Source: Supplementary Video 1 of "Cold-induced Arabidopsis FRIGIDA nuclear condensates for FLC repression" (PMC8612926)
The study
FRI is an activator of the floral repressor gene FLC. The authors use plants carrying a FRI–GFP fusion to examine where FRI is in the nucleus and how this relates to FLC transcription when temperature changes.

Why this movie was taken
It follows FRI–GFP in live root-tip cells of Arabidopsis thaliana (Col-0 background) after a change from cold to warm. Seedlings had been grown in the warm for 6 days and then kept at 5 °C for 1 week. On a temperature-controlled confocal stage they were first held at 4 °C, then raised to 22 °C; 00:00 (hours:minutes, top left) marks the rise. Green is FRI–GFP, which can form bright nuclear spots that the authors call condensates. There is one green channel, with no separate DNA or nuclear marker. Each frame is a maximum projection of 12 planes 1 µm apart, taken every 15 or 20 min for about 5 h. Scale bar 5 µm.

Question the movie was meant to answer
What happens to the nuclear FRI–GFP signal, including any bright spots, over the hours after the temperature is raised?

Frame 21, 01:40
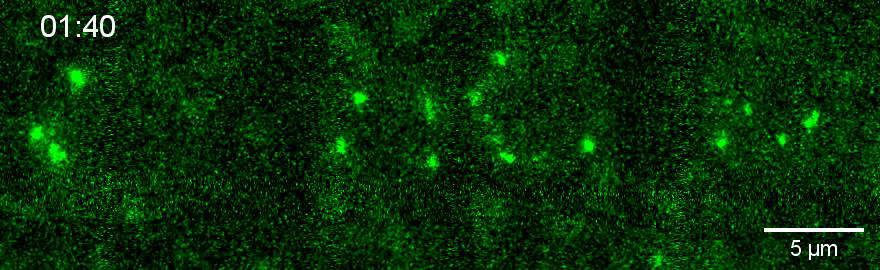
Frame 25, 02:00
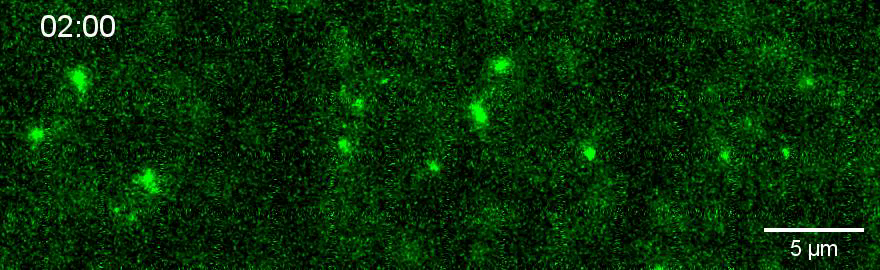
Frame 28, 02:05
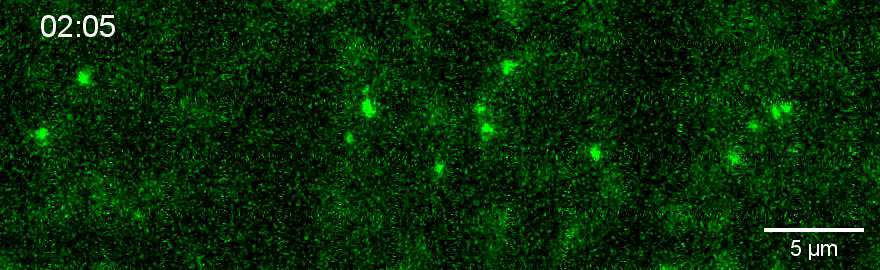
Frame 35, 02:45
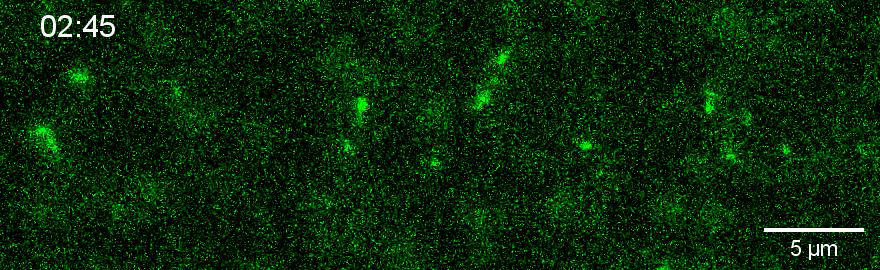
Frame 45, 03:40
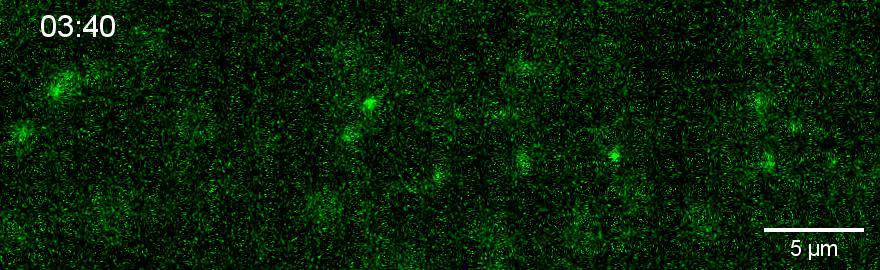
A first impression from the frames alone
Roaming FRI bodies slow down in three nuclei around 02:45–03:00, before the final fade. Seen in frames, rough estimates assuming the same body is followed: between 01:20 and 03:00 apparent steps reach about 2–5 µm per interval (first nucleus about 5 µm from 01:40 to 02:00; fourth about 5 µm from 02:25 to 02:45; third about 2 µm from 02:45 to 03:00). Afterwards the fourth nucleus's body stays at its new margin site through 04:00, the third's stays in its new lower place apart from the image stretch, and the first's moves only about 1 µm from 03:00 to 03:20. Mobility is therefore lost while the bodies are still visible, roughly an hour before they nearly disappear. Inference: this could be gelation, new tethering, changing chromatin mobility or falling ATP. Phototoxicity or hypoxia on the stage would do the same. The notes do not treat mobility as a variable that changes with time.

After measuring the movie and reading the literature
One wandering FRIGIDA body parks before fading
In warming Arabidopsis root nuclei most FRIGIDA spots hardly move, and of three wandering spots that could be followed one stopped about 2 h 45 min after warming and stayed put while it faded, one became confined and one showed no trend; spots also rearranged less with time in a movie kept cold, so a loss of movement caused by warming is not shown.

What is missing comes first. The cause of any slowing cannot be tested here: there is no chromatin marker, late photobleaching, fast tracking or energy-depleted series. One needed control, a movie kept cold, exists, and it came out against a warming-specific effect.

FRIGIDA activates the floral repressor FLC and gathers into nuclear bodies in the cold. The first reader proposed that roaming bodies in three nuclei lose mobility around 02:45-03:00 after warming.

The file holds 17 distinct images. I registered each nucleus on its unmoving spots and measured its roaming body. One of three followed nuclei fits: in nucleus 4, seven steps of 1.6-6.2 um give way to five of 0.1-0.7 um. Nucleus 1 goes from 1.4-4.8 to 0.4-1.5 um, confined rather than stopped, with a weak link at 02:05. Nucleus 3 does not fit: it was slow for three intervals, jumped at 02:45-03:00, then was slow again. Nucleus 2 could not be followed. With the cut time scanned, p=0.003 for all three, 0.015 for nucleus 4, 0.31 for nucleus 3. Links were by hand and steps are not independent.

A count that needs no linking gives different timing. Strong spots without a nearby partner in the next image number 26/70 from 01:00 to 02:05, 5/26 to 02:45 and 6/42 to 04:00. The fall comes at about 02:05, where the series shifts and dims, not at 02:45. Fading alone does not create it: dimming early spots by half still gives 25/68. Dim moving bodies could nevertheless be missed, since 30%-brightness spots mostly are.

In Video 2, held at 4 C with the same stated settings, unpartnered spots also fall, from 18/45 to 13/55 and 24/97. One roamer stops on joining a fixed spot; another, weakly linked, still appears to move about 2 um per interval near six hours. Stopping therefore does not need warming. Temperature and cells differ, so stage stress or phototoxicity is weakened, not excluded.

My preferred reading, about 50%, is capture within dwell-and-jump motion: a roaming body eventually stays at a site or joins another. That is inference. Chance dwells and gradual settling of bodies after any temperature shift remain serious rivals.

The paper reports disappearance, fluctuating number, growth and fusion, not motion; Extended Data Fig. 8l gives stills, 8n-o area and number for the cold series, and Fig. 2 images from 6 h onward. Nuclear bodies that dwell, move and slow are known in animals. What is left is one clear instance in a plant nucleus, of modest interest. Many nuclei, faster imaging and a chromatin marker would decide it.

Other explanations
1. Chance dwell with no change of rate. For: nucleus 3; 3 nuclei; window chosen from the same data. Against: scan-corrected p=0.003 for three nuclei, 0.015 for nucleus 4. About 20%.
2. Gradual settling or ageing of bodies after any temperature shift (coarsening, gelation). For: unpartnered spots fall in both movies (26/70 to 6/42; 18/45 to 24/97). Against: one Video 2 roamer apparently still moves near 6 h; no material test. About 12%.
3. Warming-specific loss of mobility (chromatin change, ATP). For: nuclei 1 and 4. Against: nucleus 3, the fall at about 02:05 not 02:45, and the same kind of fall at constant 4 C. About 5%.
4. Phototoxicity, hypoxia or stage stress. For: single series, hours under a coverslip; also fits a fall in both movies. Against: with the same imaging settings stated, 1.8-2.8 um steps appear at 5-6 h in Video 2, though in other cells and on weak spots. About 8%.
5. Linking, detection or restart artefact. For: hand links; weak links in nuclei 1 and 3; shift and dimming at 02:05 coincide with the identity-free fall; bodies at 30% brightness mostly missed. Against: flux handover in nucleus 4 and recovery at 45-60%. About 5% as the whole account.
Drift and stretch do not explain nucleus 4 through 03:40: its landmark triangle keeps its shape to 0.26 um.

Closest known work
Nearest: PMC3262012 (passages opened): fly Polycomb bodies slow during development, and it cites Cajal bodies alternating between chromatin association and diffusion. Same: nuclear bodies dwelling, moving and slowing. Differs: animal, development, not recovery from cold. LEFT AS NEW: only the instance, a mobile FRI body arrested before fading in 1 of 3 followed nuclei.
PMC8612926 (source, opened): same movie; reports disappearance and fusion, not motion.
PMC10338335 and PMC10338334 (passages opened): FRI-GFP condensate number and size with and without COOLAIR; no tracking in what was returned.
PMC12254321 (opened): chromatin state alters condensate mobility; drugs, cultured cells.
PMC11058242 (opened): phytochrome B bodies occupy preferred sites and particular ones vanish on warming; no tracks in what was returned.
PMC11920827 (opened): yeast proteasome condensates contact and release the nuclear periphery while dissolving; repeated release, not arrest.
PMC8613291 (abstract only): chromatin slows nucleolar coalescence.

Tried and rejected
Automatic registration failed for nucleus 4 from 03:40 because of tissue stretch; shifts were set by hand, and the identity-free count was rerun with a wider search, which removed the false 2 of 3 unmatched spots at 03:20-03:40 in a check. Nucleus 2 roamer not followable. Late roamer-to-landmark flux ratios in nucleus 1 rejected because neighbours lie about 15 px away; 04:00 flux of two nucleus 4 landmarks used approximate positions. My own expectation that rearrangement would drop at 02:45 was not borne out. Searches for plant nuclear-body tracking during temperature recovery gave no direct match.

